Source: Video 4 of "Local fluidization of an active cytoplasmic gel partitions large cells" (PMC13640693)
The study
The authors prepare cell-free cycling Xenopus laevis egg extract with its actin left intact, add sperm nuclei with attached centrosomes, and image repeated cell cycles. They test how the cytoskeleton contributes to the organization of cytoplasm after mitosis, using drugs and other perturbations.

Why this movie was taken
It is the actin-perturbed counterpart of a movie of untreated extract. Latrunculin B (10 µM) was added to depolymerize F-actin. Top left, magenta: EB1-mApple, microtubule plus ends, also used to see centrosomes. Top right, green: Lifeact-GFP, F-actin probe. Bottom left, cyan: LysoTracker Deep Red, acidic vesicles (lysosomes and endosomes). Bottom right: merge of EB1 and LysoTracker. Widefield imaging; the printed clock runs from 0:00:00 to 3:03:29 (read as h:min:s). Scale bar 200 µm.

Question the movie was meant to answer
How are acidic vesicles distributed relative to microtubules and centrosomes over successive cell cycles when F-actin is depolymerized?

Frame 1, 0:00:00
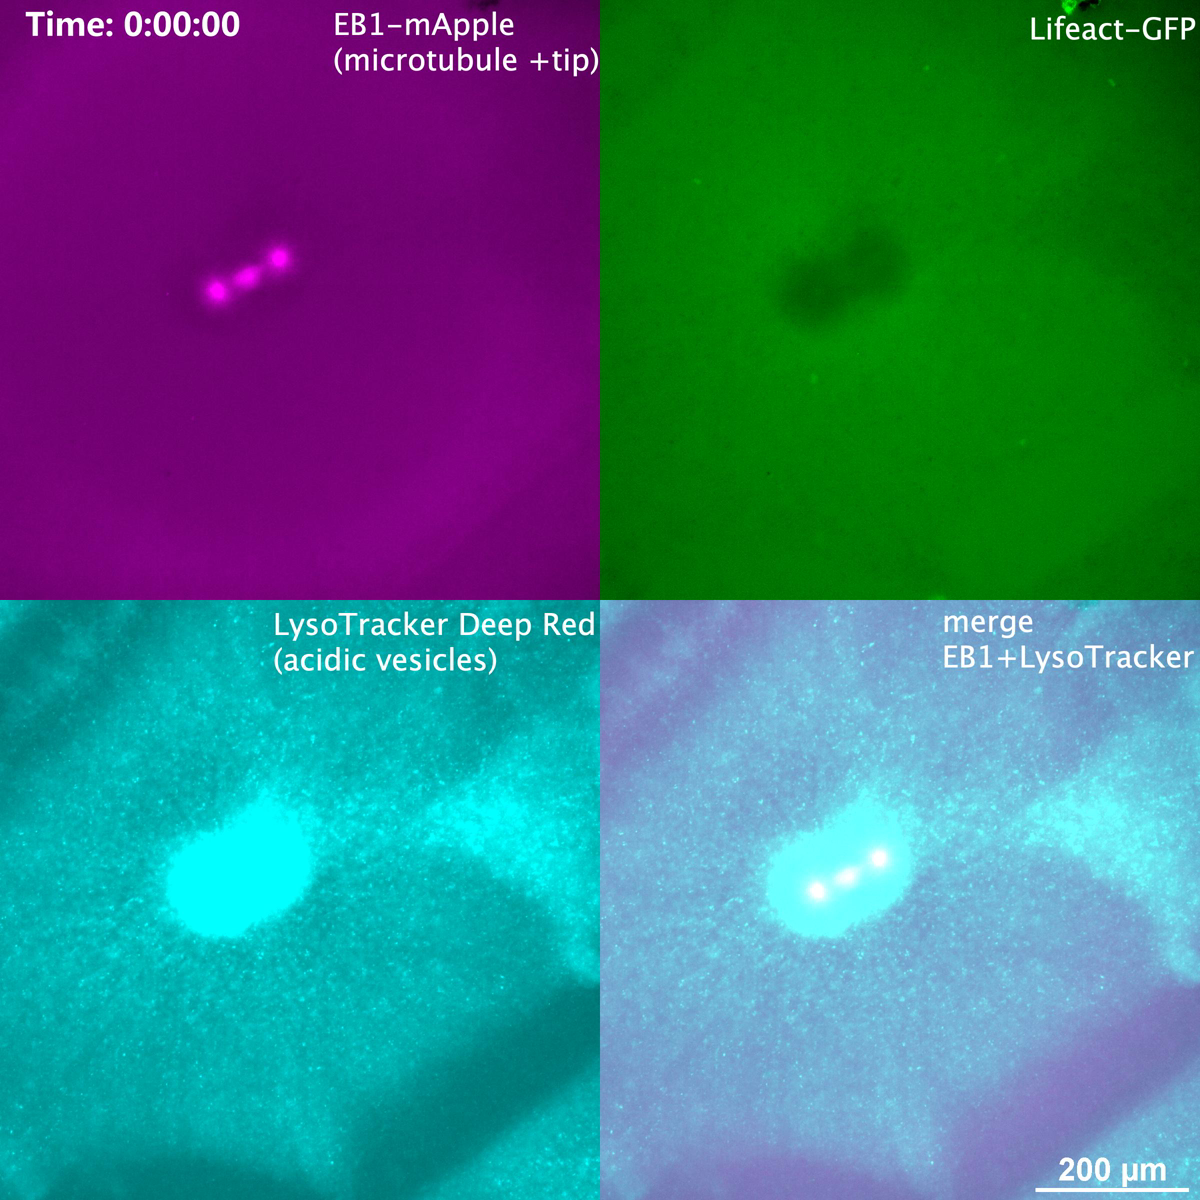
This is undiluted frog egg cytoplasm without a cell boundary, cycling between interphase and mitosis around added sperm nuclei. In such extracts, centrosomes grow large microtubule asters in interphase, dynein carries vesicles inward along them, and mitosis shrinks the asters into spindle-associated arrays. Neighbouring asters can divide the cytoplasm into cell-like compartments. Actin networks can resist, pull on or tether organelles, so latrunculin (inferred here) tests how well microtubules gather acidic vesicles without F-actin.

At the start, the microtubules are already focused at three sites in a row. The outer two, about 90 µm apart, are probably separated centrosomes, with a spindle or nuclear region between them. Such compact EB1 foci without visible extended asters suggest mitosis, but one frame, without a DNA marker, cannot fix the phase.

Acidic vesicles have already concentrated into a two-lobed mass nearly 200 µm long around these foci, consistent with inward transport before filming began. A separate vesicle-rich patch and vesicle-poor bands show that the surrounding cytoplasm is uneven too. Lifeact is diffuse, with no obvious cables, as expected if F-actin is lost; its matching dark zone probably reflects probe displaced by packed organelles, though optical absorption or scattering could contribute.

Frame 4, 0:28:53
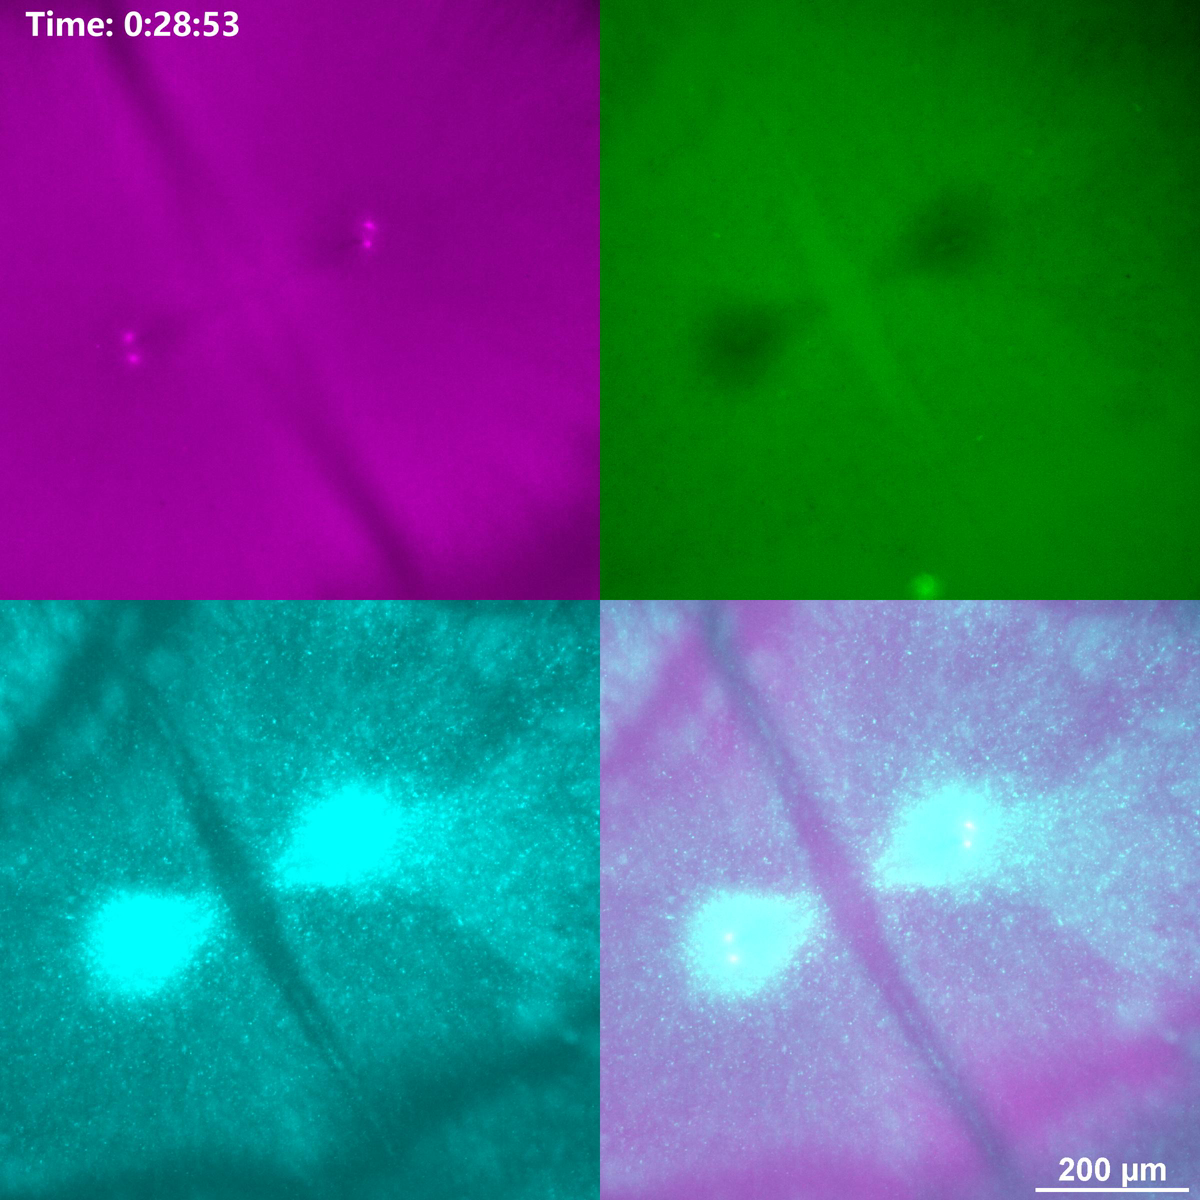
The extract has left mitosis and split its acidic vesicles between two interphase territories, even with F-actin presumably depolymerized. This supports the earlier mitotic reading: the middle EB1 focus, probably the spindle or its midzone remnant, vanished as the polar asters grew, their EB1-rich fronts spreading roughly 17 µm/min and now passing beyond the field. The poles moved from about 90 to 340 µm apart, and each centrosome has resolved into a pair, ready for the next cycle.

The single vesicle mass divided and followed the centrosomes, as expected if dynein holds vesicles near microtubule minus ends. Each cloud tapers toward the midline with its centrosomes about 20 µm to the outer side, suggesting vesicles lag as dynein pulls the asters apart.

A vesicle-poor band now separates the asters. Ten minutes ago it was clearly EB1-poor along most of its length; EB1 has since nearly refilled it between the centrosomes and stays low only farther out. In other extracts, PRC1 and Kif4A limit such overlap. Lifeact is about 5–13% brighter in the band than beside it. Actin-intact extract does the opposite: a companion movie shows Lifeact dropping at this midplane, where F-actin is locally disassembled (PMC7759381). The brightening therefore favours unbound probe filling organelle-poor cytoplasm, and supports actin loss.

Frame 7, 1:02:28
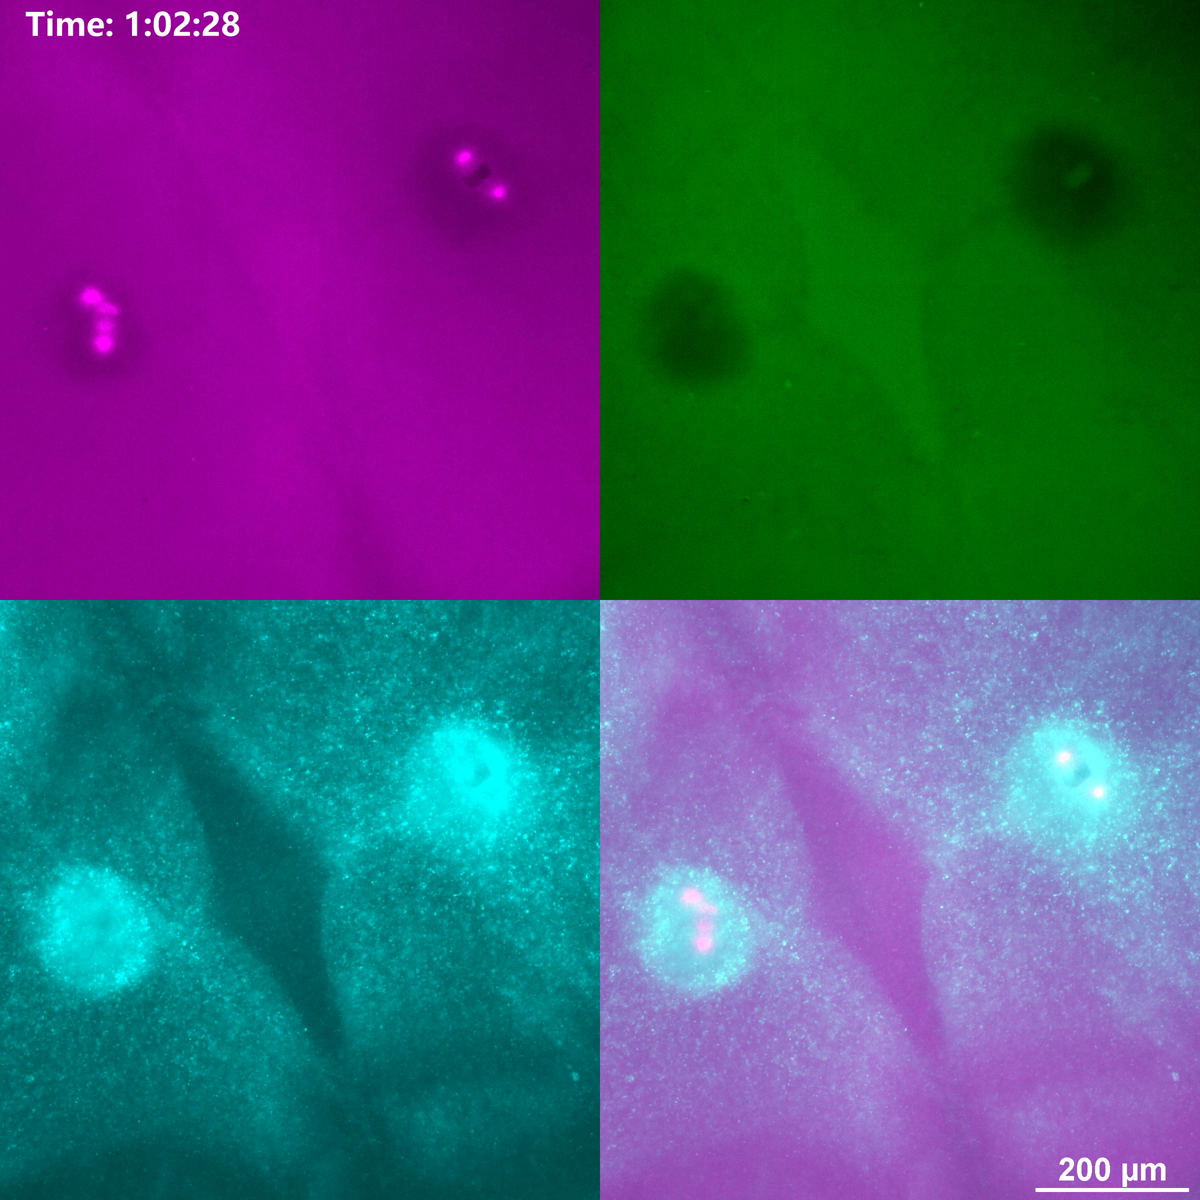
The two territories are entering mitosis out of step. On the far side, paired centrosomes still flank an intact nucleus, which excludes EB1 and vesicles but admits some Lifeact. Its neighbour had a similar nucleus ten minutes earlier; that hollow is now gone and bright EB1 fills the gap between the poles, suggesting nuclear envelope breakdown and spindle assembly. A passing Cdk1 wave or a local timing difference could explain the lag.

During interphase the centrosome pairs moved from about 340 to 540 µm apart, slowing from roughly 9 to 7 µm/min, while spacing within each pair rose to about 65 µm. In the last ten minutes their distance held, but not because they stopped: the far pair went on outward by about 25 µm, while the near poles, now mitotic, drifted some 20 µm back toward the midline. That return, more than vesicles catching up, centres the near poles in their rounded cloud; the far cloud still lags its centrosomes by about 20 µm. The clouds' dimming could be dispersal or bleaching, since LysoTracker also fades across the whole field.

The vesicle-poor zone widened to about 100 µm, probably as both asters cleared vesicles inward, and perhaps as fluid filled the space they left, without needing intact F-actin. It is no longer EB1-poor, and its smooth Lifeact favours probe filling organelle-poor cytoplasm.

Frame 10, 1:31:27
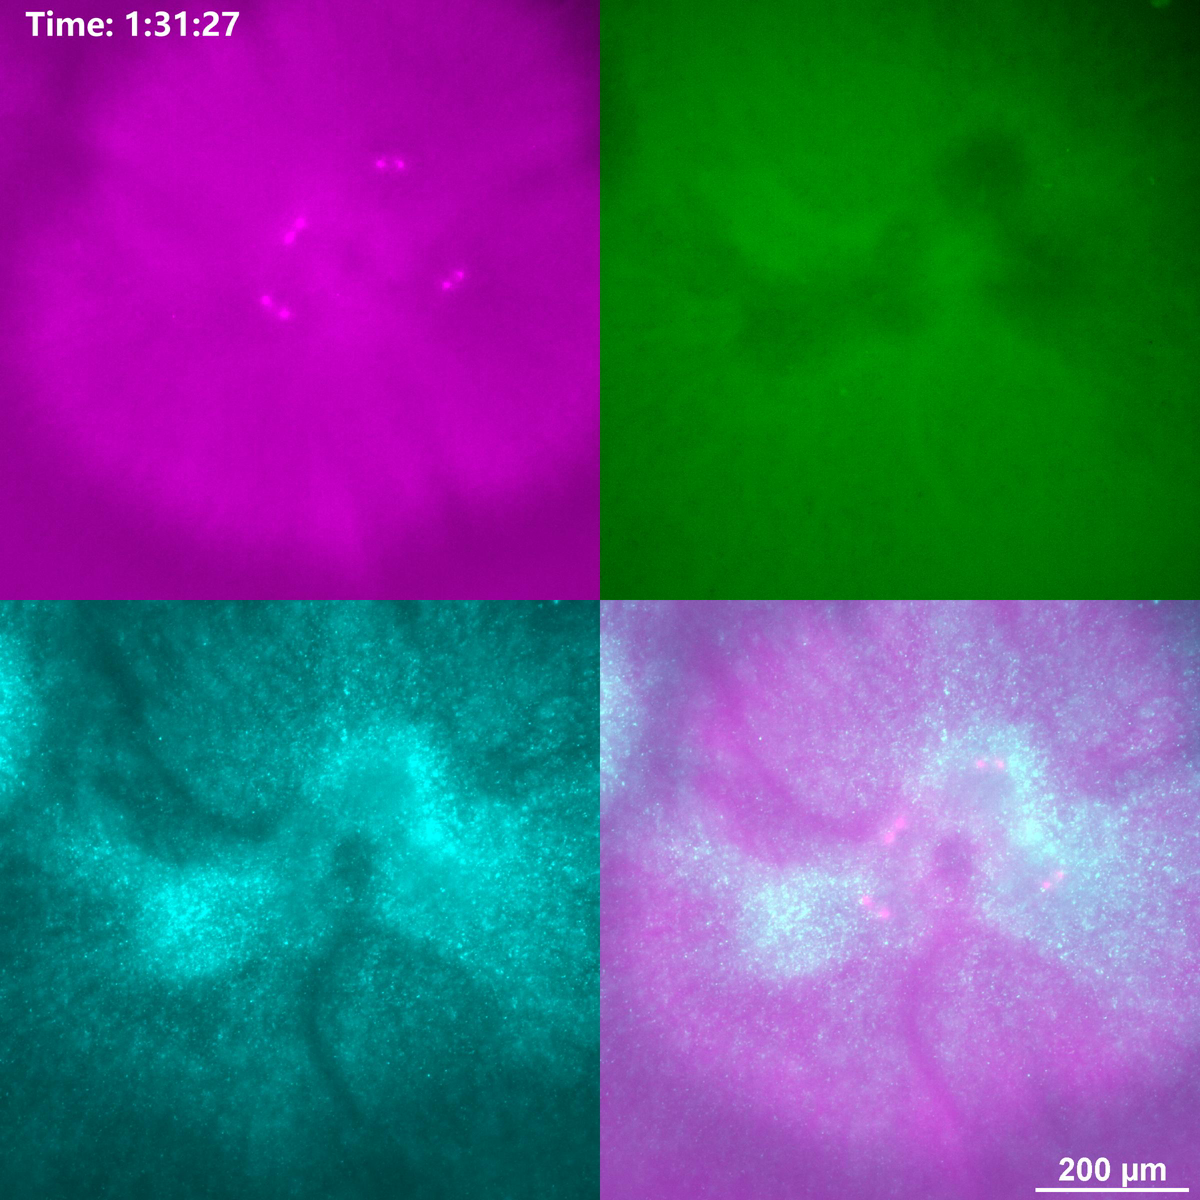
Both spindles lost their spacing in mitosis, and the extract has now returned to interphase as one crowded, four-centred array. The lagging nucleus had also formed a spindle within ten minutes. By then the spindles had moved from about 540 to 140 µm apart, one travelling roughly 310 µm, the other 80, faster than any separation seen in interphase.

The spindles outran their vesicles. The near cloud stretched from about 160 to 360 µm long with its spindle at the leading tip, its centre moving only about half as far; the far spindle likewise slid to the inner edge of its cloud. The vesicle-poor zone narrowed and folded around the faster spindle, so cytoplasm ahead was pushed or flowed too, but bulk flow carrying whole territories does not fit. Microtubule pulling across the boundary, residual contractility or external flow could drive it; losing the actin gel probably made the cytoplasm easier to move through.

At mitotic exit, microtubules grew outward behind one shared EB1 front at about 20–25 µm/min, and the poles became four centrosome pairs. Vesicles now bridge the two territories, leaving the old boundary as two arms and a small central pocket, so that partition did not survive mitosis. The stretched cloud's densest part still lies about 100 µm behind the nearest centrosomes, a lag left from the mitotic movement that gathering has not yet repaired.

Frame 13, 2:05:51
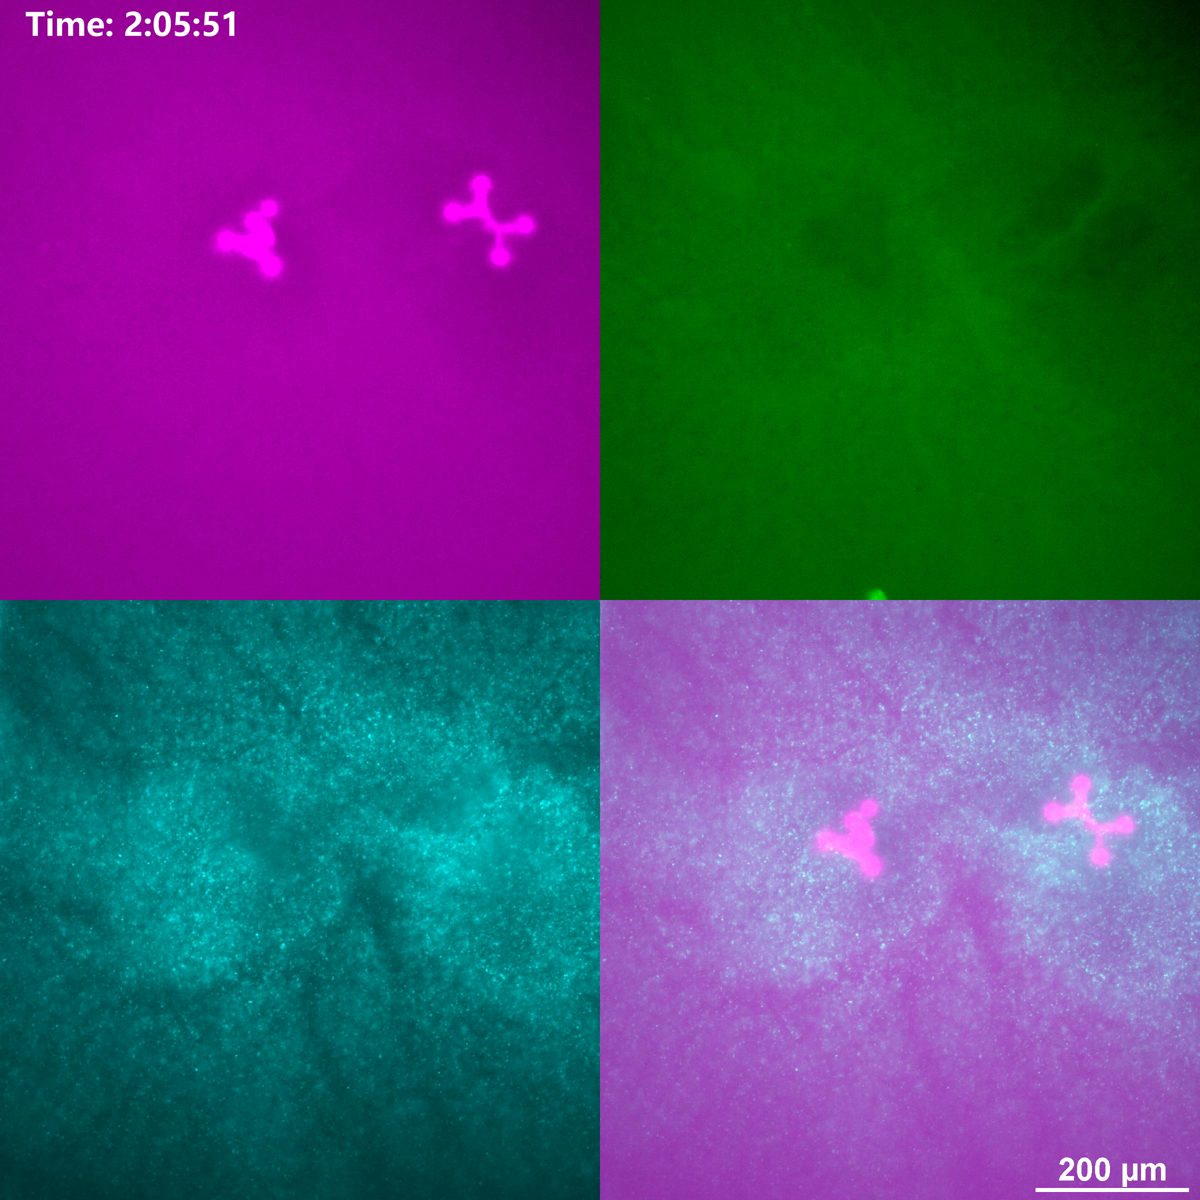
In this mitosis, neighbouring spindles have run together: four nuclei are now just two EB1-rich arrays, each with about four poles. During the preceding interphase the four asters spread their centrosome pairs apart again. The lagging vesicle cloud met its centrosomes, though one nucleus held few vesicles, and a central vesicle-poor pocket widened to roughly 125 µm. Separation and clearing therefore still work with F-actin presumably lost.

The failure came within the last ten minutes, as the nuclear Lifeact spots disappeared, consistent with nuclear envelope breakdown. If nearest neighbours (probably sisters) paired up, one pair closed a gap of about 370 µm and the other about 155 µm. Each array sits within about 30 µm of its pair's former midpoint, which suggests sisters drew together rather than drifting with one shared current.

The pocket collapsed to a narrow wedge and the clouds smeared out, probably with weaker inward transport as the asters shrank. The near array again lies ahead of its vesicles, about 90 µm inward of the cloud centre. In fly syncytial embryos, actin-rich furrows prevent metaphase spindle collisions (PMC10153138); actin may provide similar restraint here. Shared multipolar arrays could missegregate chromosomes, but DNA is unlabelled.

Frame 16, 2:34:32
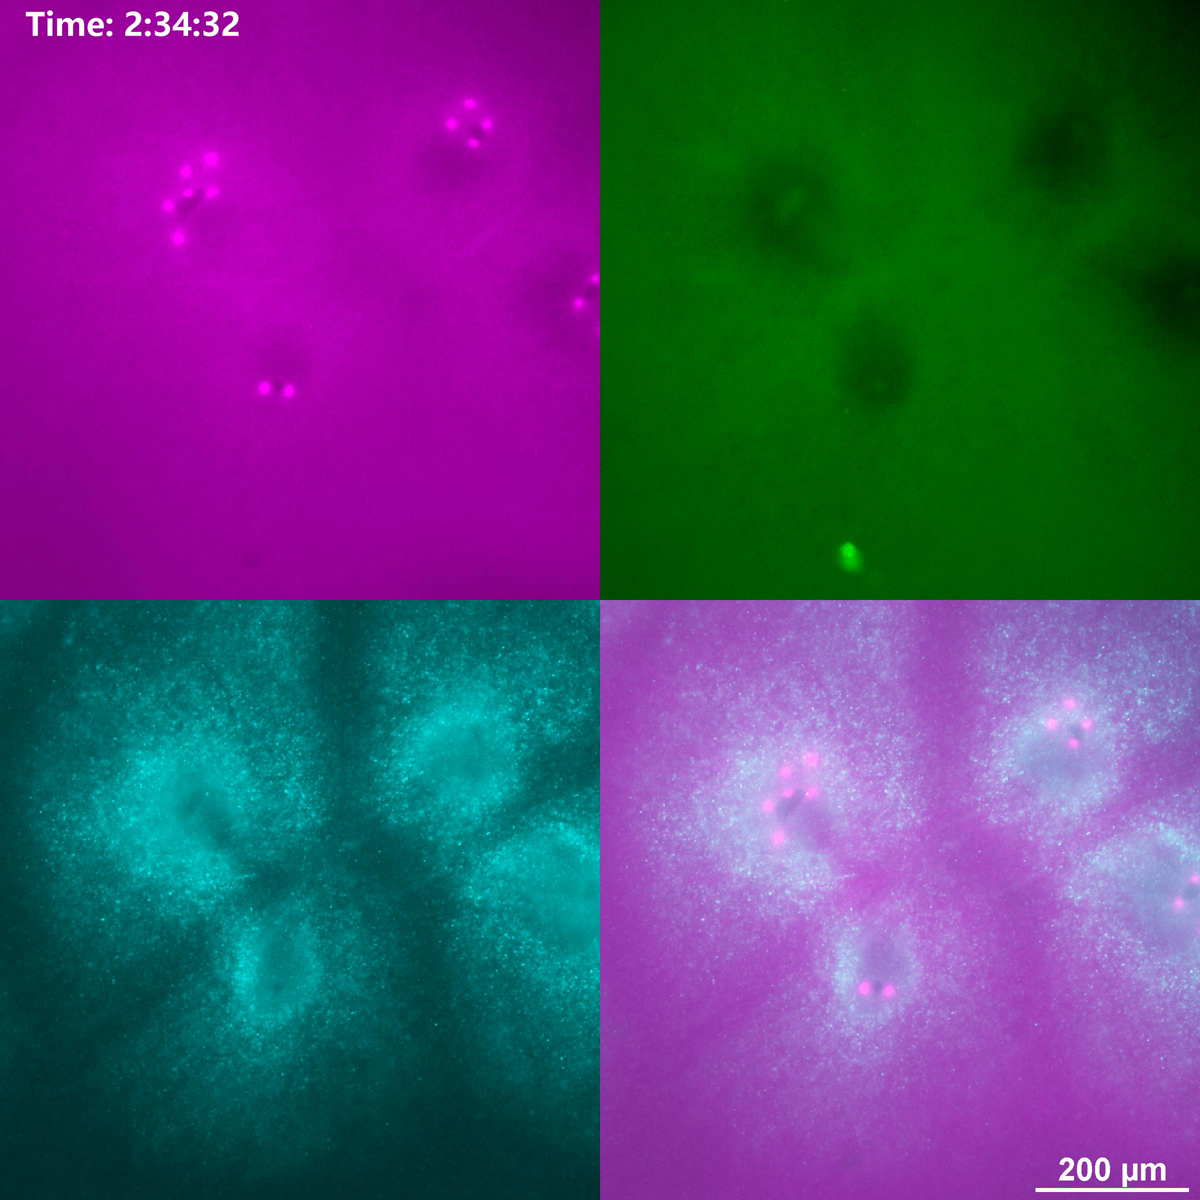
The extract has left its multipolar mitosis and rebuilt four separate vesicle territories, so repartitioning works with F-actin presumably lost, but centrosome inheritance has gone wrong. The two four-poled arrays produced groups of six and two centrosomes on one side and four and four on the other, with part of the last group now beyond the field. This fits eight duplicated poles split 3:1 and 2:2. Normal divisions of four nuclei would have given eight territories with one pair each. EB1-excluding hollows beside visible centrosome groups suggest nuclei reformed, though their DNA content is unknown.

The two arrays first grew separate EB1 fronts that met in a cleft, and vesicles cleared there first. The fronts then swept outward at roughly 18 µm/min. Within each array, groups separated from about 200 to 270–280 µm in the last ten minutes, and vesicle-poor lanes opened between them. Several centrosome groups again lie toward the outer side of their clouds, supporting trailing dynein-driven transport. Smooth Lifeact along the lanes shows no actin barrier.

